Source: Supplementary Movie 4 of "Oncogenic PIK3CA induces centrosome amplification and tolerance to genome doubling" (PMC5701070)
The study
The authors made mice in which one copy of Pik3ca, at its own locus, can be switched to the cancer hotspot mutation H1047R by adding 4-hydroxytamoxifen (4-OHT). They use primary mouse embryonic fibroblasts (MEFs) from these mice to examine early effects of the mutation on centrosomes, mitosis and chromosome number.

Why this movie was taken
It belongs to an assay of how cells respond to a doubled genome. MEFs treated with 4-OHT were incubated overnight with 10 µM dihydrocytochalasin B (DCB), which blocks cytokinesis and so raises the fraction of binucleated, tetraploid cells. DCB was washed out and the cells were filmed. This file shows Pik3ca H1047R mutant cells only, in one greyscale panel that looks like transmitted light; no fluorescent marker is described for it. Filming is stated to start 72 h after 4-OHT and last 30 h, with an image every 15 min; the file has 98 frames, which would cover only about 24 h at that interval. No clock or scale bar is seen in the first and last frames.

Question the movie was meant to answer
What do binucleated mutant cells do in the hours after DCB is washed out?

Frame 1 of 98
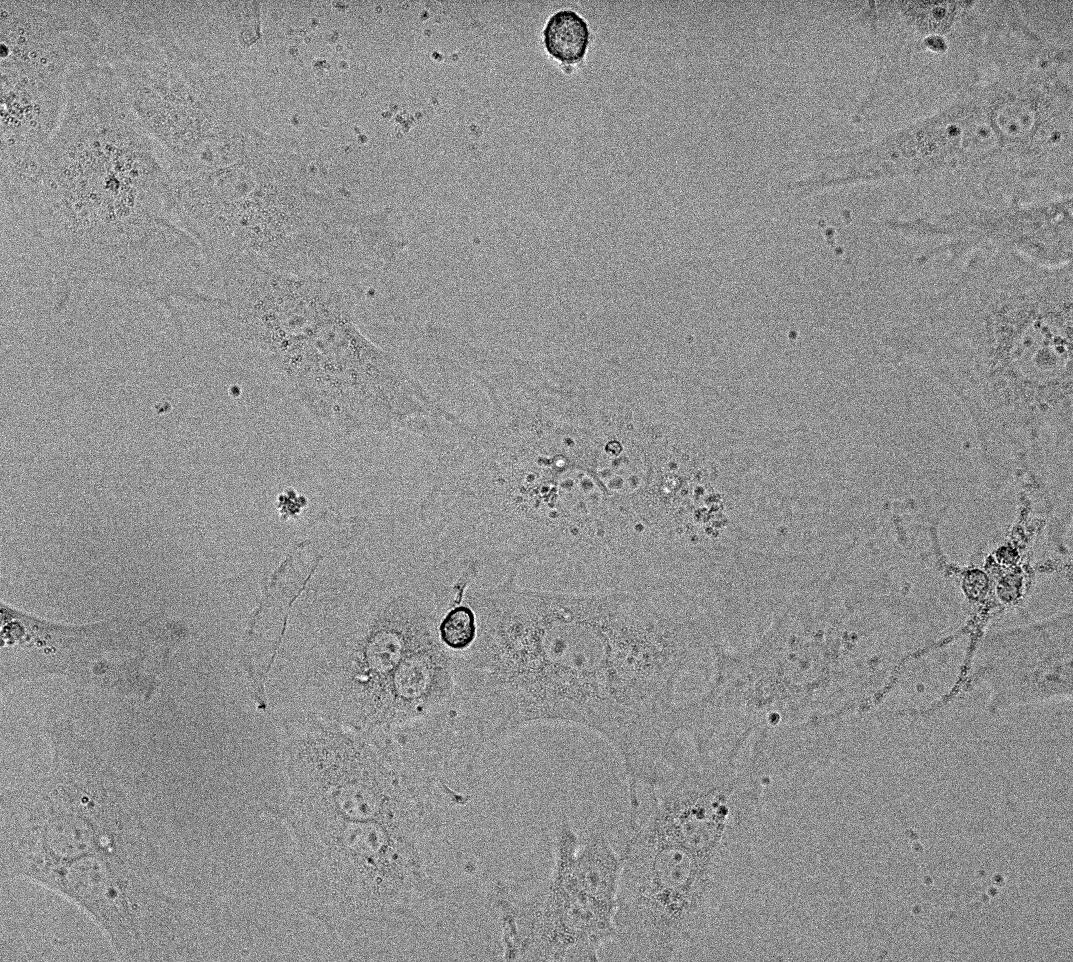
These fibroblasts have most likely been through mitosis without cytokinesis. DCB blocks actin polymerization, so the contractile ring fails while the microtubule spindle still separates the chromosomes. The result is one cell with two nuclei, a doubled genome and normally two centrosomes instead of one. If such a cell replicates its DNA and centrosomes, it enters mitosis with extra spindle poles, which it must cluster into two or risk a multipolar division. In other work, failed cytokinesis can arrest cells through p53 (PMC5287111), yet most wild-type tetraploid MEFs made with cytochalasin B still entered mitosis (PMC3208627). H1047R makes p110α overactive, raising PIP3 and AKT signalling; the film can show whether mutant cells stay put or cycle again, but cycling alone would not prove a mutant effect.

At the start, most cells are in interphase: they lie flat and well spread, with smooth nuclear outlines and distinct nucleoli. Several clearly hold two similar-sized nuclei pressed together, including the central granular cell, the cell beside the small dark rounded body, and others below. Their broad spreading suggests that actin has probably recovered at least partly. One cell at the right is instead drawn into a compact body with beaded, branching processes, perhaps from lingering drug effect, stress or death. The isolated rounded bodies could be mitotic or dying; no chromosomes are resolved in them, so later behaviour must decide.

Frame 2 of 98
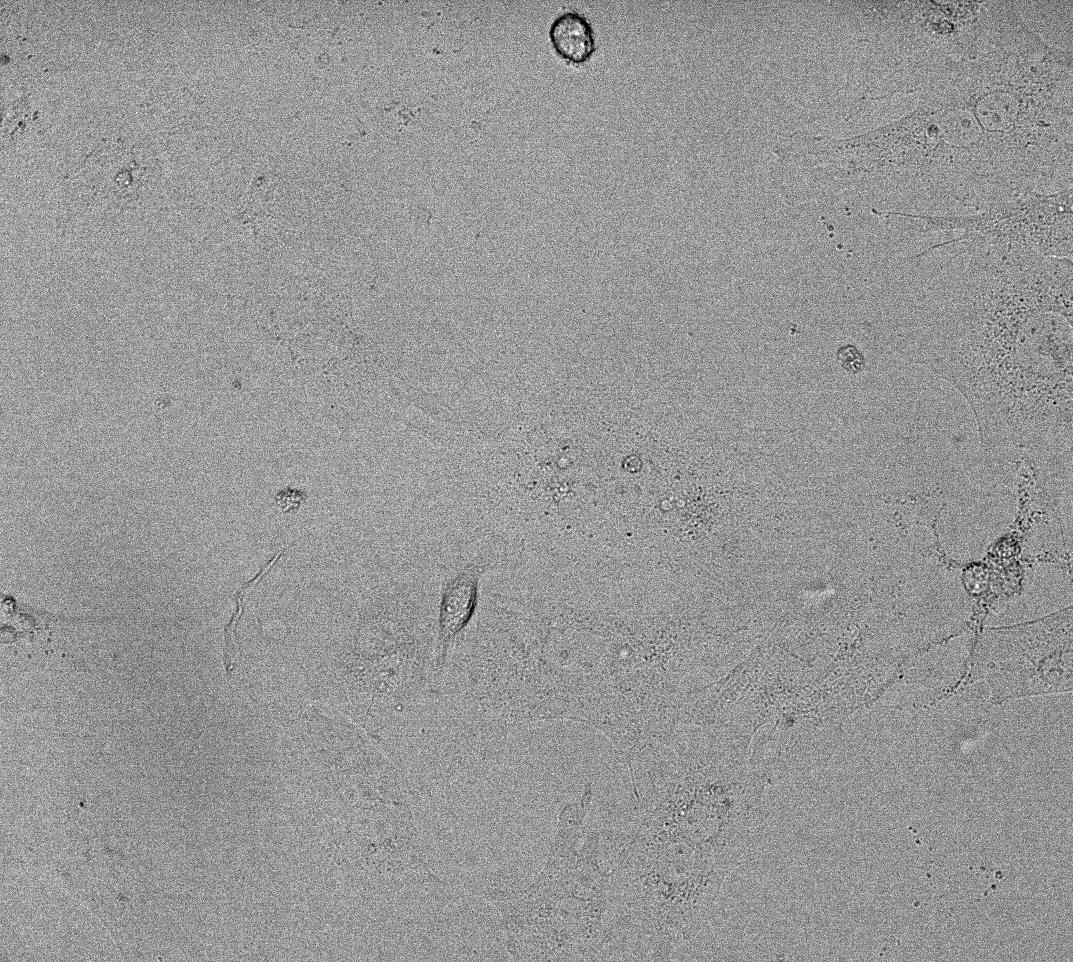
The small rounded body beside the binucleate cell is alive and has begun to spread. Already held by one thin process, it changes within one interval from a compact sphere into a spindle with tapering ends. Elongating this fast needs working adhesions and a dynamic cytoskeleton, which fits actin recovery after DCB washout. This weakens the earlier mitotic-or-dying reading for this cell: it stays single, with no second daughter, so no division is shown. Its small size beside the tetraploid fibroblasts makes exit from a failed tetraploid mitosis unlikely. It may be a small diploid cell respreading, or a macrophage-like cell of the kind found in primary MEF cultures.

The thin curved outline to its left redraws itself into a narrow sliver. It has no nucleus or cell body, so it is more likely a ruffling margin of a very flat fibroblast than a separate cell, another sign of live actin. The binucleate cells stay flat; their nuclei look fainter because focus has shifted, so this is not evidence of nuclear envelope breakdown. The paired nuclei at upper right cannot be scored here for the same reason, the topmost cell stays round, and the branched cell stays contracted.

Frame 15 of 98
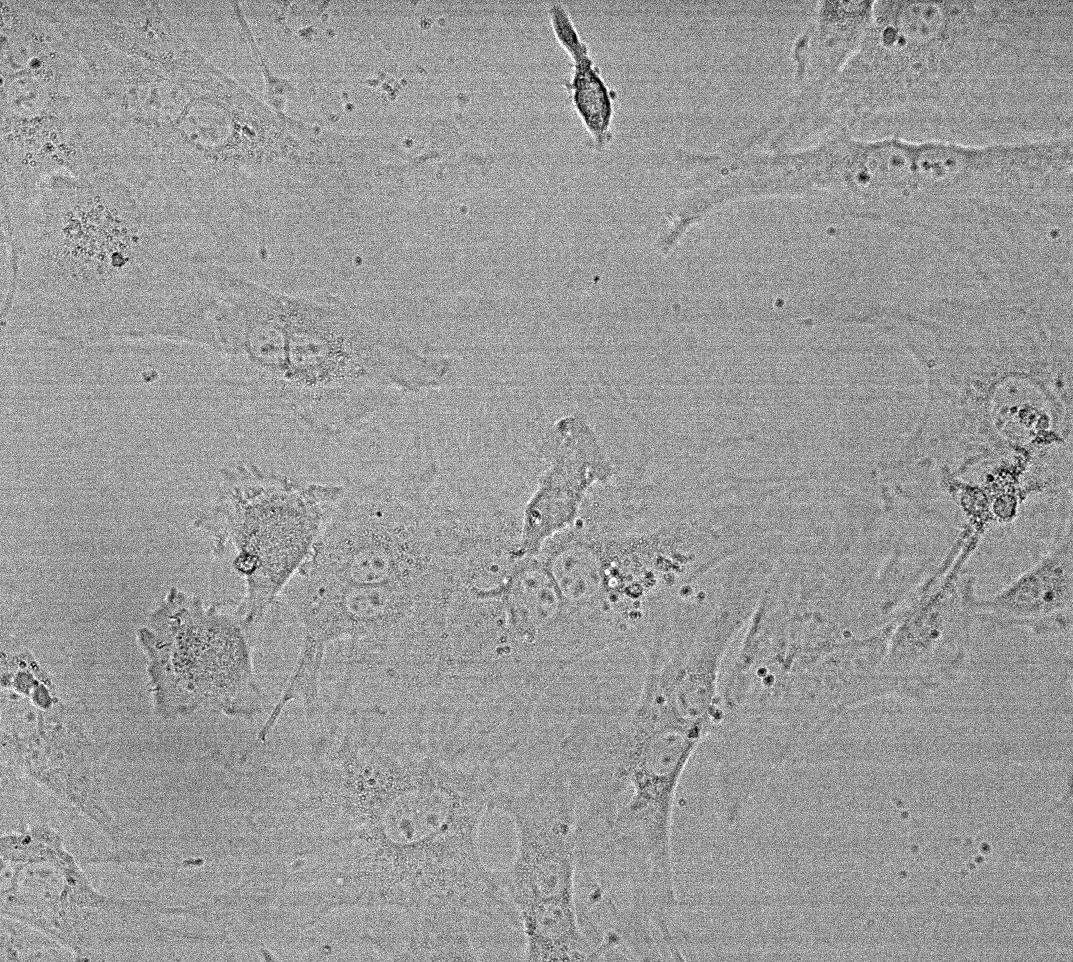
At least one tetraploid mutant cell has re-entered mitosis and cleaved. The binucleate cell left of centre keeps two clear nuclei through frame 11, then by frame 13 has rounded into a large, refractile body, the cortical stiffening and loss of adhesion typical of mitosis. By frame 14 it is two bodies with ruffled margins, still touching at one point, and by frame 15 both are respreading, one still carrying a clump of debris. Intact nuclei to two daughters thus took about 45 min or less. Two daughters suggest a two-way division, probably with extra centrosomes clustered into two poles, but neither spindle nor chromosome distribution is visible. The cleavage shows that the contractile ring works again after DCB washout.

A flat cell at the right edge probably divides at almost the same time: it is a smooth round body in frame 13 and two adjoining bodies in frame 14, which then spread separately. It lies partly out of view and its nuclei were not countable, so its ploidy is unknown. The neighbouring binucleate cell contracts and migrates up beside the daughters, trailing a tail, but stays in interphase, as does the central one. The topmost round cell elongates, so it was not dead.

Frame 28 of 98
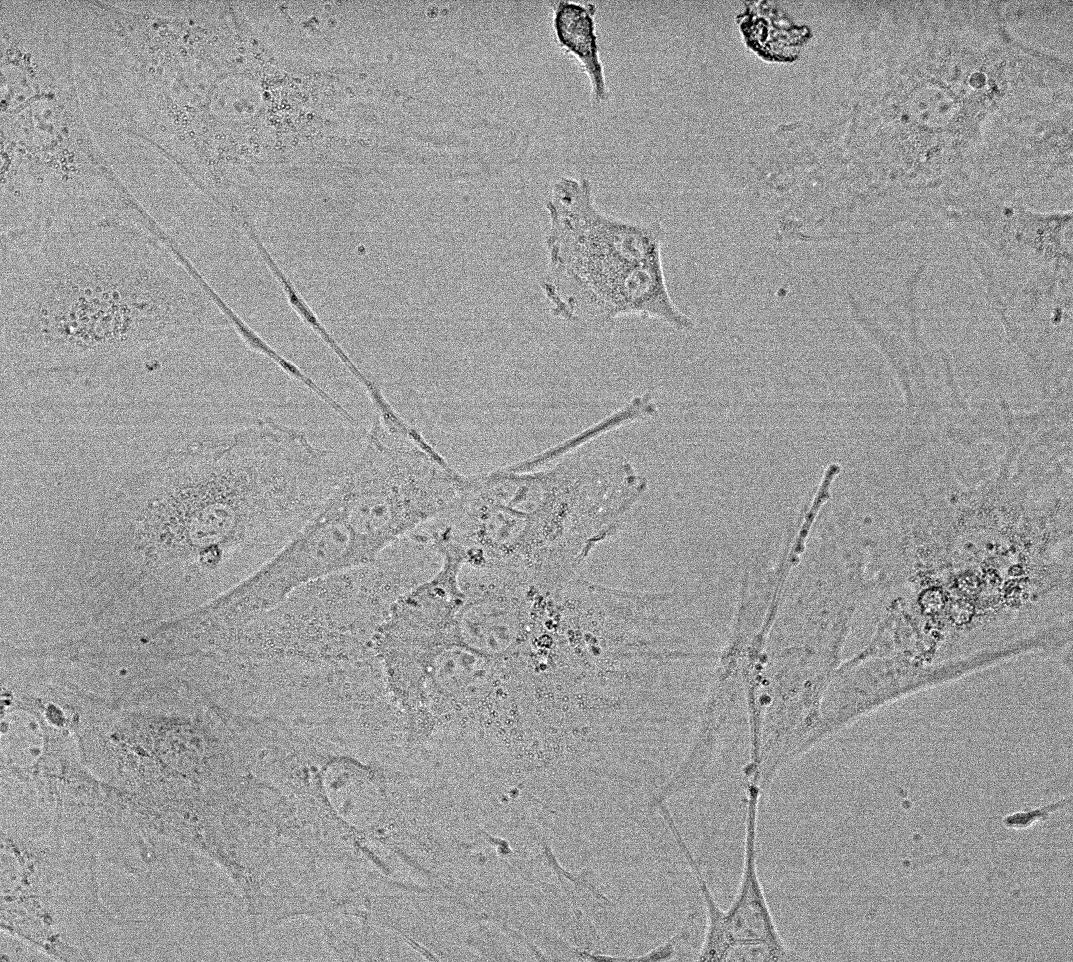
The mitotic pair has returned to interphase. Both daughters throw out broad curved lamellipodia within about half an hour, pointing mostly away from each other, then flatten, and each shows a single nucleus with nucleoli. The parent had two nuclei, so its chromosomes were probably mixed on one shared spindle and packaged into one nucleus per daughter. That supports the two-way division suggested earlier; each daughter may be mononucleate yet near-tetraploid, though transmitted light cannot reveal missegregation.

The other binucleate cells I can follow stay in interphase and instead migrate. One travels toward the central cell with its nuclear pair intact. Two long beaded processes come to join its rear, but they run from binucleate cells farther to the upper left that reach toward it, so they are mainly those cells' extensions rather than its own tail. Another crawls down from the upper right over a neighbour, and the lower one withdraws downward on a drawn-out tail. Actomyosin is clearly working again. No further division is evident in these roughly three hours, so cell-cycle re-entry is not synchronous, but this is too short to call the others arrested.

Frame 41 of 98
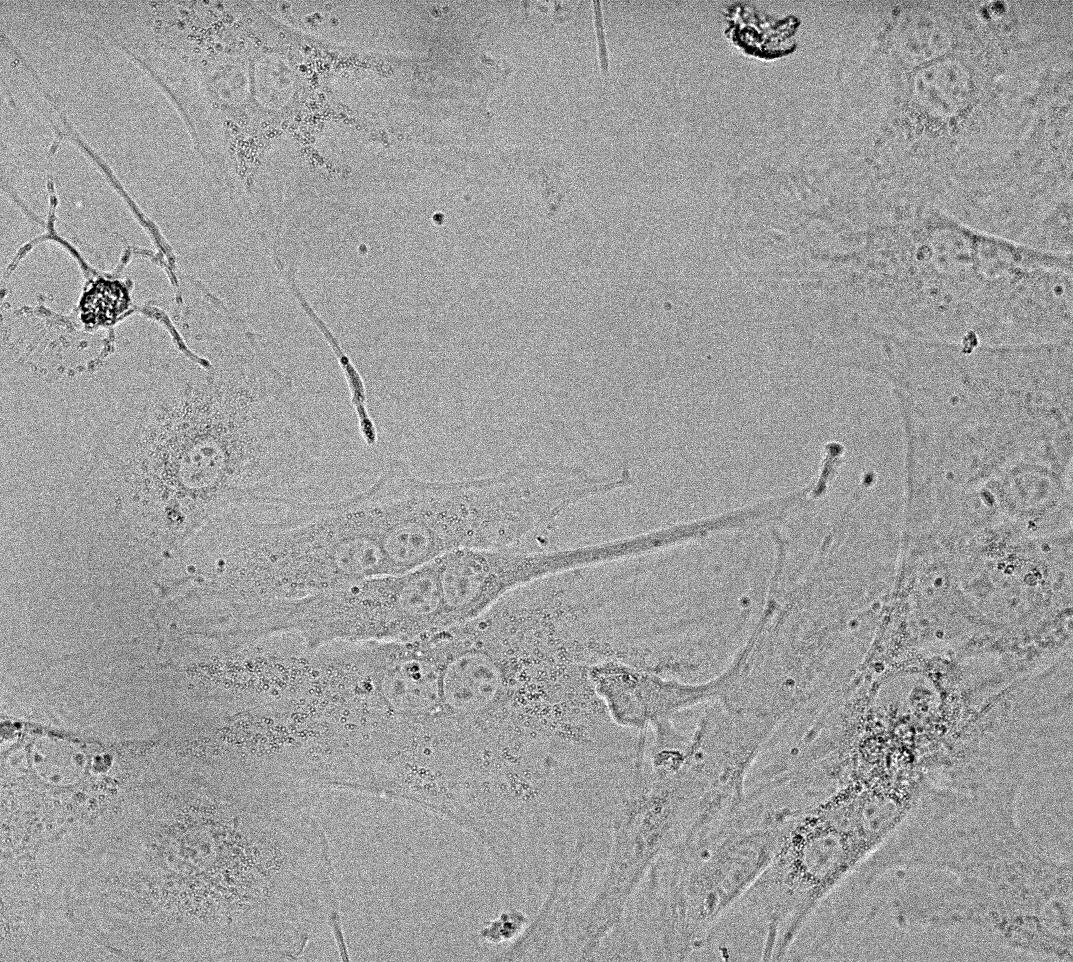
Most of the binucleate cells I can follow remain in interphase, while one neighbour collapses. The granular cell at upper left, still flat at frame 36, starts drawing in at frame 37 and by frame 38 is a dark, pitted body on branched, beaded processes; it stays that way at frame 41. Mitotic cells also leave retraction fibres, but this irregular body, with no daughters yet, fits apoptosis or acute contraction better. Granules hide its nuclei, so I cannot tie the collapse to tetraploidy.

The three central binucleate cells keep their nuclear pairs, and two elongate side by side, as contacting fibroblasts often do. The small cell near the top also shows two nuclei as it crawls out of view. The debris-carrying daughter of the earlier division still has one nucleus.

The two long processes draw back toward the cells they came from. One shortens toward the upper left; the other lets go of the central cell by about frame 37 but stays stretched out, its far end still stuck to the substrate.

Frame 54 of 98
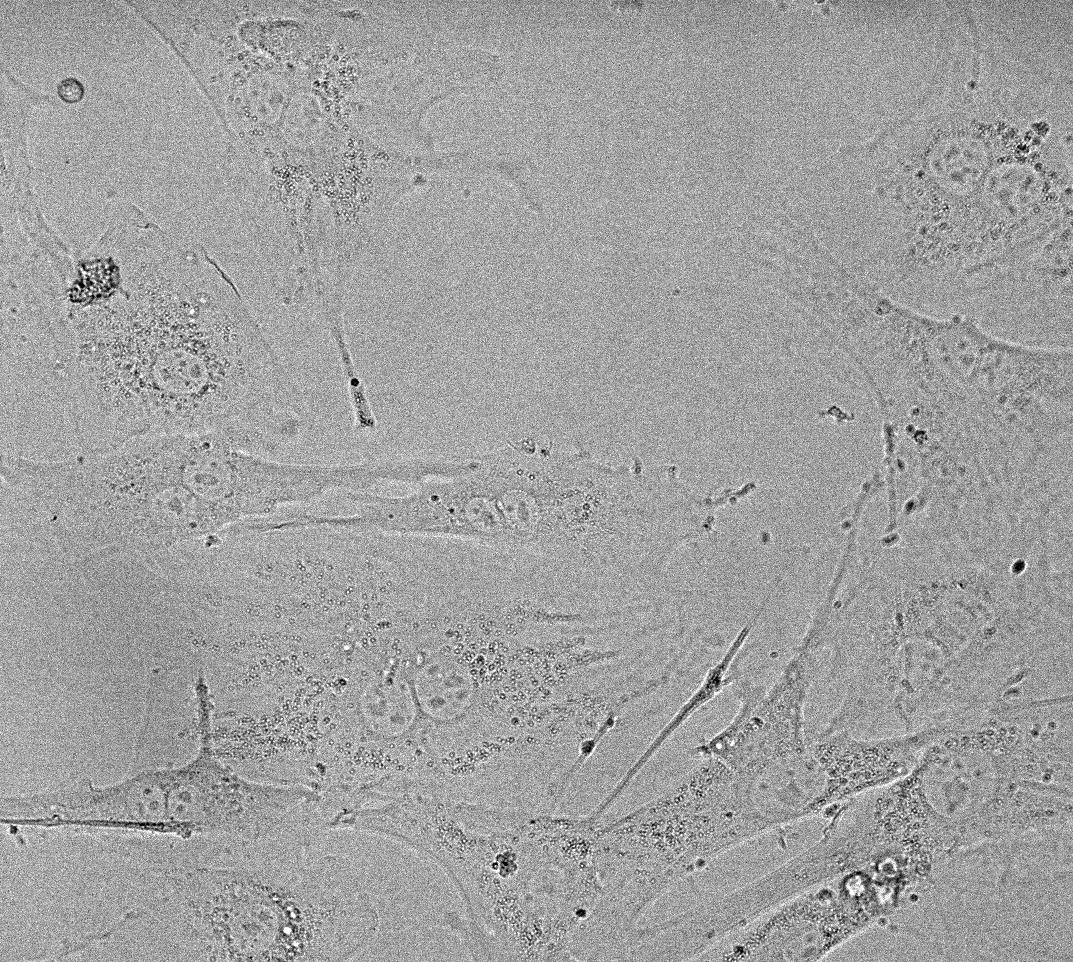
The binucleate mutant cells I can follow remain in interphase and spend these roughly three hours migrating. The two that lay side by side slide past each other in opposite directions, each keeping its nuclear pair. The one moving left thins its long tail to a beaded thread that pulls back after frame 50, as expected when rear adhesions yield to actomyosin tension. The granular central cell and the upper-right cell also keep two nuclei, and another binucleate cell crawls in at lower left. No division is evident, so re-entry still looks uncommon about 13 hours in; G1 arrest or a long cycle could explain this equally.

The collapsed cell at upper left never respreads or yields daughters. By frame 52 its processes have largely disappeared, leaving an irregular clump, which favours death over temporary contraction. Its mononucleate neighbour is a daughter of the first division: it loses its debris by about frame 42, stays in interphase and gathers granules around its nucleus. Granular cytoplasm from the upper-left binucleate cell now runs into the nearby process, confirming that the process belongs to it.

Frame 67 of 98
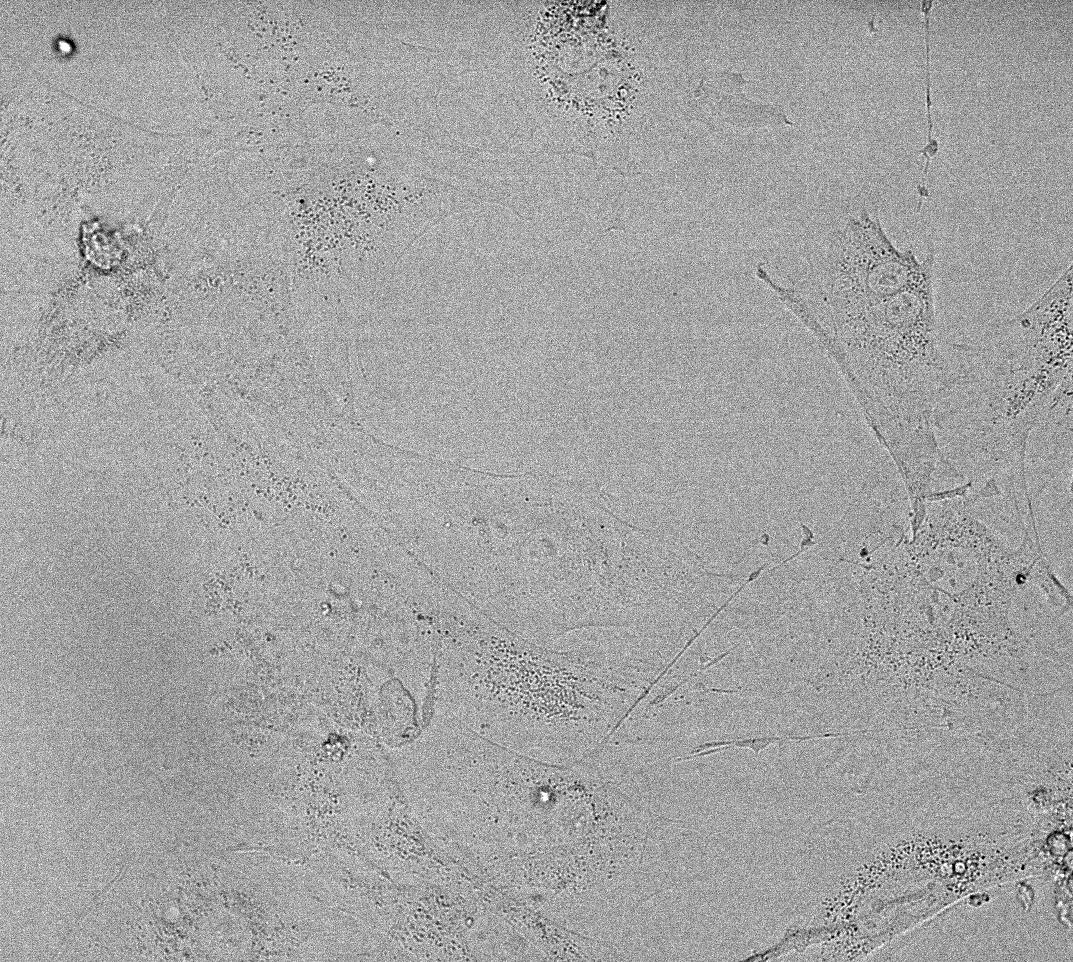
The binucleate mutant cells keep migrating without dividing, now about 16 hours in. The pair that slid apart and the granular central cell all still show two nuclei shortly before this frame; the nuclei fade here because focus has shifted, not through envelope breakdown. Two more binucleate cells crawl in from the top, and the right-hand one contracts around its nuclear pair before spreading downward again. It never becomes spherical or yields daughters, so this is motility rather than mitosis. Staying in interphase for so long fits either a G1 delay or simply a long cycle; G1, S and G2 cannot be told apart without a cell-cycle marker.

The upper-left binucleate cell draws its long process back and then extends a broad margin, as a migrating cell reclaiming its own extension would. Cells at lower right move left, leaving thin retraction fibres where adhesions outlasted the departing cell body. The mononucleate daughter of the first division, now crowded with granules, moves up against the dead cell's remains; engulfment is possible but not shown.

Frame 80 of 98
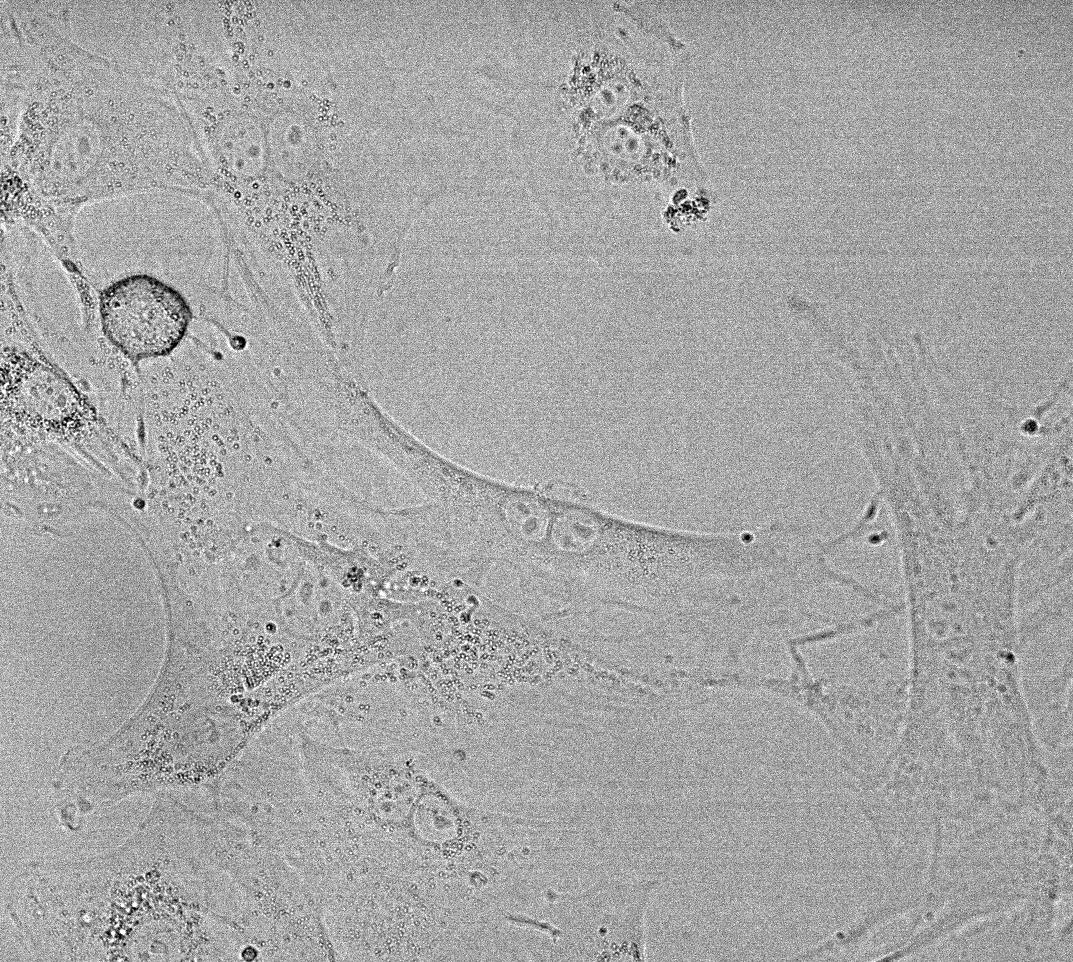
A second binucleate cell enters mitosis, nearly 20 hours in. It is the left-moving member of the pair that slid apart: its two nuclei are clear through frame 69 as it settles beside the granular mononucleate daughter, and although only one is distinct in some later frames, the paired outline is visible again in frame 79. By then it is pulling in narrow processes, and one interval later, at frame 80, it is a large, smooth sphere held by beaded retraction fibres. Rounding this fast fits mitotic disassembly of adhesions plus a stiffened cortex and raised internal pressure. The smooth outline, without blebs, argues against apoptosis, though chromosomes are not visible. Many hours in interphase therefore did not mean permanent arrest for this tetraploid cell.

The other binucleate cells still in view keep their nuclear pairs. The right-hand one contracts, moves past its neighbour and leaves the field still binucleate. The other member of the sliding pair stretches along a smooth concave edge, typical of contractile tension between anchored ends. The granular daughter separates from the dead cell's remains, which argues against engulfment.

